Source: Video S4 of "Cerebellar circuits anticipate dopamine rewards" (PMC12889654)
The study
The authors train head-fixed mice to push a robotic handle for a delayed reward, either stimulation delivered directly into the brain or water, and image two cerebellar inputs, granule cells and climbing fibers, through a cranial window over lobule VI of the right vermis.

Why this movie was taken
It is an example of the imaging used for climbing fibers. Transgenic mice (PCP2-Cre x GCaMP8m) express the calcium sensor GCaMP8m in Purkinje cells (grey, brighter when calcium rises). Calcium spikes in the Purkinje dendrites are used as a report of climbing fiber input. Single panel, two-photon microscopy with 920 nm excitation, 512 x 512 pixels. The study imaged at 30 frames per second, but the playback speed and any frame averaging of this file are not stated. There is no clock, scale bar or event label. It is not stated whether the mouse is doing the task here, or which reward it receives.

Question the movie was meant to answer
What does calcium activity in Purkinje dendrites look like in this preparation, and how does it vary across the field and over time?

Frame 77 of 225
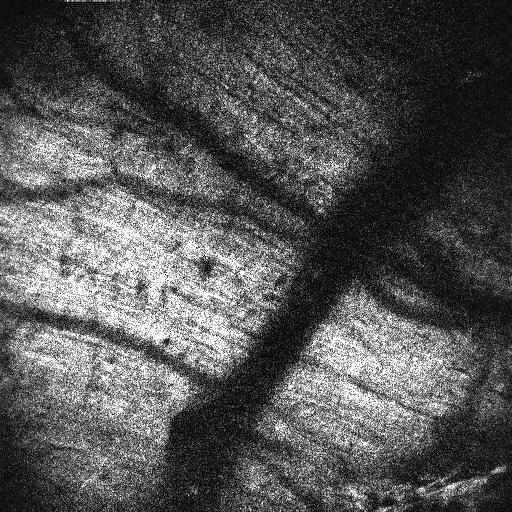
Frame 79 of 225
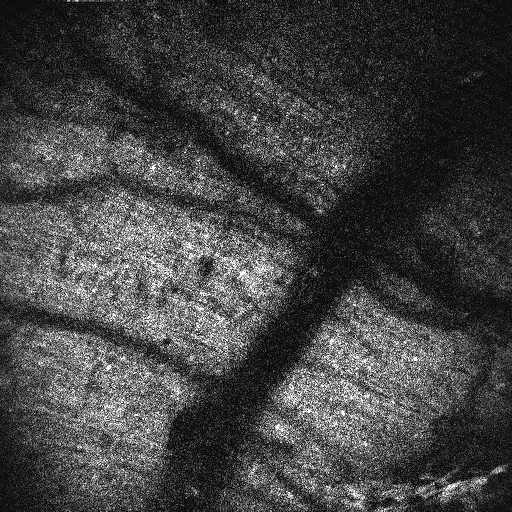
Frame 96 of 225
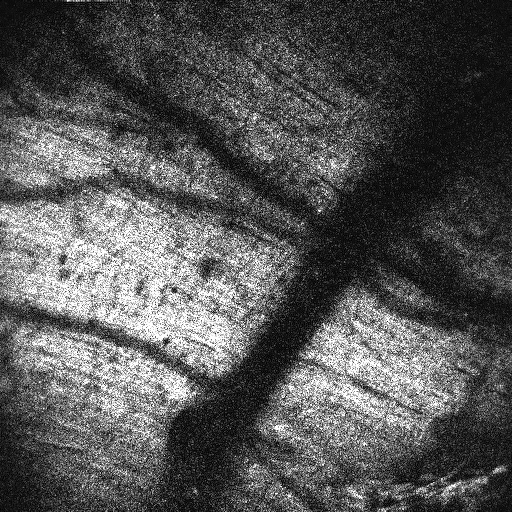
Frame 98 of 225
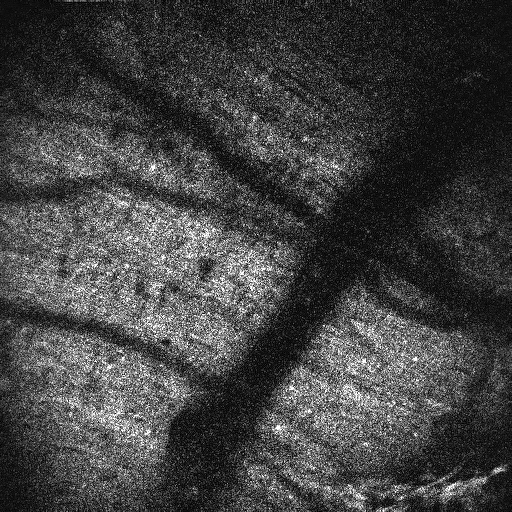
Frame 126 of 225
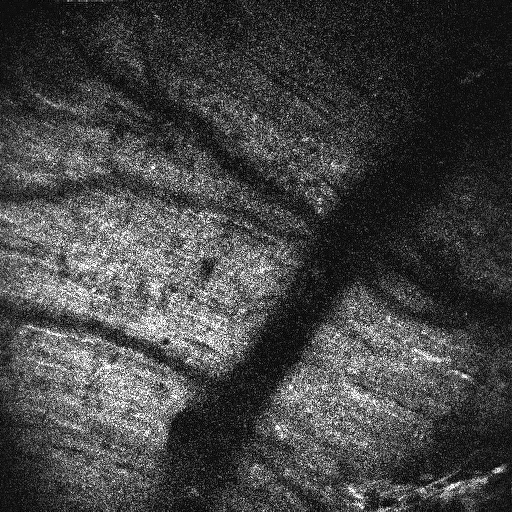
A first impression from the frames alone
A smaller second rise follows every widest volley after about three or four frames. Seen, from the notes: the five widest volleys (77, 96, 135, 164, 185) are each followed by another rise at 80, 100, 139, 166-167 and 188, a lag of 2-4 frames and mostly 3-4. The second rise recruits a different subset each time: far strips at 80, both sides of the trunk at 100, much of the field at 139, the main sheet and trees below the lower side vessel at 166-167, the main sheet at 188. Other close pairs are 46-47 then 49-50, and 161 then 164. Known: olivary neurons are coupled and can oscillate or rebound after firing. If one file frame were one 30 Hz acquisition frame, the lag would be roughly 0.1 s, within the range expected of an olivary rhythm, but the time base is not stated. Inference: a broad discharge may reset olivary phase, so that a changing subset fires on the next cycle. Against it, partial rises are common throughout, so chance has to be excluded, and volleys 15 and 41 have later followers (about 22 and 46).

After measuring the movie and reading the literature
Second rise after wide volleys: unproven, already plotted
In this movie, five of the widest bursts of Purkinje dendrite calcium are each followed by some smaller rise 3 to 5 frames later, but only 3 or 4 of the 5 pass a peak test, small rises are common throughout, and five events are too few to tell the pattern from chance.

Said first: no event log, clock or manipulation is available, so cause cannot be tested, and the chance test has low power.

Climbing fibers drive calcium spikes in Purkinje dendrites, and in this field many fire together in wide volleys. The first reader proposed that the five widest are each followed by a smaller rise as the inferior olive resets its rhythm.

The brightness changes are there. The image is steady to about 0.1 pixel and the vessel barely changes. The mean over 142 strips returns to baseline two frames after a volley and rises again by about 0.07 at four frames, in all five regions. But 'every' is too strong: 4 of 5 or 3 of 5 volleys pass a peak criterion within 2-4 frames, and 5 of 7 or 3 of 7 when volleys 15 and 41 are kept, against 16 of 38 or 6 of 26 other peaks.

Is that more than chance? Lag four alone gives p = 0.004, but choosing it afterwards raises this to 0.11, or 0.26 with all seven volleys; shifted times give 0.29 and 0.46. Volley 135 supplies nearly half of the effect, and the trace has no autocorrelation peak at these lags. Yet a planted bump of the observed size is found in only 24-52% of runs. The contingency is unproven, not disproved.

The olivary timing fares worse. In single 30 Hz raster frames, events should appear displaced by about one frame across the field. Simulated and injected displacements are recovered; the movie shows 0.15 +/- 0.21 frame. A file frame therefore probably covers two or more acquisition frames and the lag is probably at least 0.2 s, slower than the roughly 9 Hz rhythm reported in awake mice. Followers also do not favour strips silent in the volley, except weakly at 139.

The source paper already plots a smaller second climbing fiber peak about 0.5 s after the first reward response (Fig. 5C, 5T; Extended Data Fig. 5), though the passages read do not discuss it. The movie's followers may be that response. Against this, the frame duration needed gives too low an event rate and too short a trial interval. In the one other climbing fiber movie, 3 of 6 large peaks re-rise, about the base rate.

Verdict: real brightness changes; a contingency that five events cannot settle, chance slightly ahead; the main alternative is already plotted. The event log and raw traces would decide.

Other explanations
1. Reward-locked double response, about 33%. For: the paper plots a smaller second climbing fiber peak about 0.5 s after the first in rewarded trials; relative size near one quarter resembles the movie average; Fig. 1P looks like the same field. Against: matching 0.5 s to lag 4 needs about 0.13 s per frame (4 acquisition frames), where event counts give 0.57 Hz, below 0.85 Hz; the mean volley interval of 28 frames would be about 3.8 s, faster than the plotted 8-11 pushes per minute. No labels; task state unknown.
2. Olivary rhythm or phase reset, about 9%. For: air-puff-evoked complex spike rhythm, median 9.1 Hz. Against: the lag is probably at least 0.2 s, no autocorrelation peak. A slower rhythm, or a frame lasting two acquisition frames, is not strictly excluded; the lower quartile of spontaneous rhythm is 4.7 Hz.
3. Movement, handle return or other behaviour, about 8%. Fits variable lag and subset; not testable here.
4. Motion, focus or display artefact, about 2%: registration and vessel signal argue against it; small axial movement cannot be ruled out.
5. Indicator tail: does not explain a re-rise, because the average returns to baseline by lag 2.

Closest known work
PMC12889654 (source, opened): plots a smaller second population climbing fiber peak about 0.5 s after the first reward response. Same: large then small, with a dip between. Differs: reward-aligned and trial-averaged; here no labels or clock. Left as new, if real: the same sequence after unlabelled single volleys with a changing subset, which is not established.
PMC6538185 (opened, passages): awake mouse complex spikes rhythmic near 9 Hz after air puffs, rebound or refractoriness judged insufficient as sole explanation; crus 1/2 electrophysiology, faster time scale.
PMC11343686 (opened, passages): widespread climbing fiber spiking after delayed water reward; no second peak found in the passages read.
PMC6845228 (opened, passages): climbing fiber reward prediction; no second rise found there.
PMC6844646 and PMC10393294: search abstracts only (secondary climbing fiber increases tied to fast motor behaviour; gating of olivary output).

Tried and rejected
My first version called the contingency 'not real' and said media-3 peaks decay monotonically. Both were too strong: the power test shows low sensitivity, and 3 of 6 media-3 peaks do re-rise, at about the base rate. Peak-interval permutation was dropped: its p of 0.004 (intervals 2-4) is for a criterion the real intervals (5, 4, 4, 3, 9) do not meet. Row-profile inspection showed no clear onset edges, but its single-event simulation discriminated poorly, so the cross-spectral slope was used. Media-3 also gives a near-zero row slope, -0.06 +/- 0.20, so it is not a single-frame positive control; only simulated and injected controls exist. Silent-first, active-second complementarity: seen weakly only at 139.

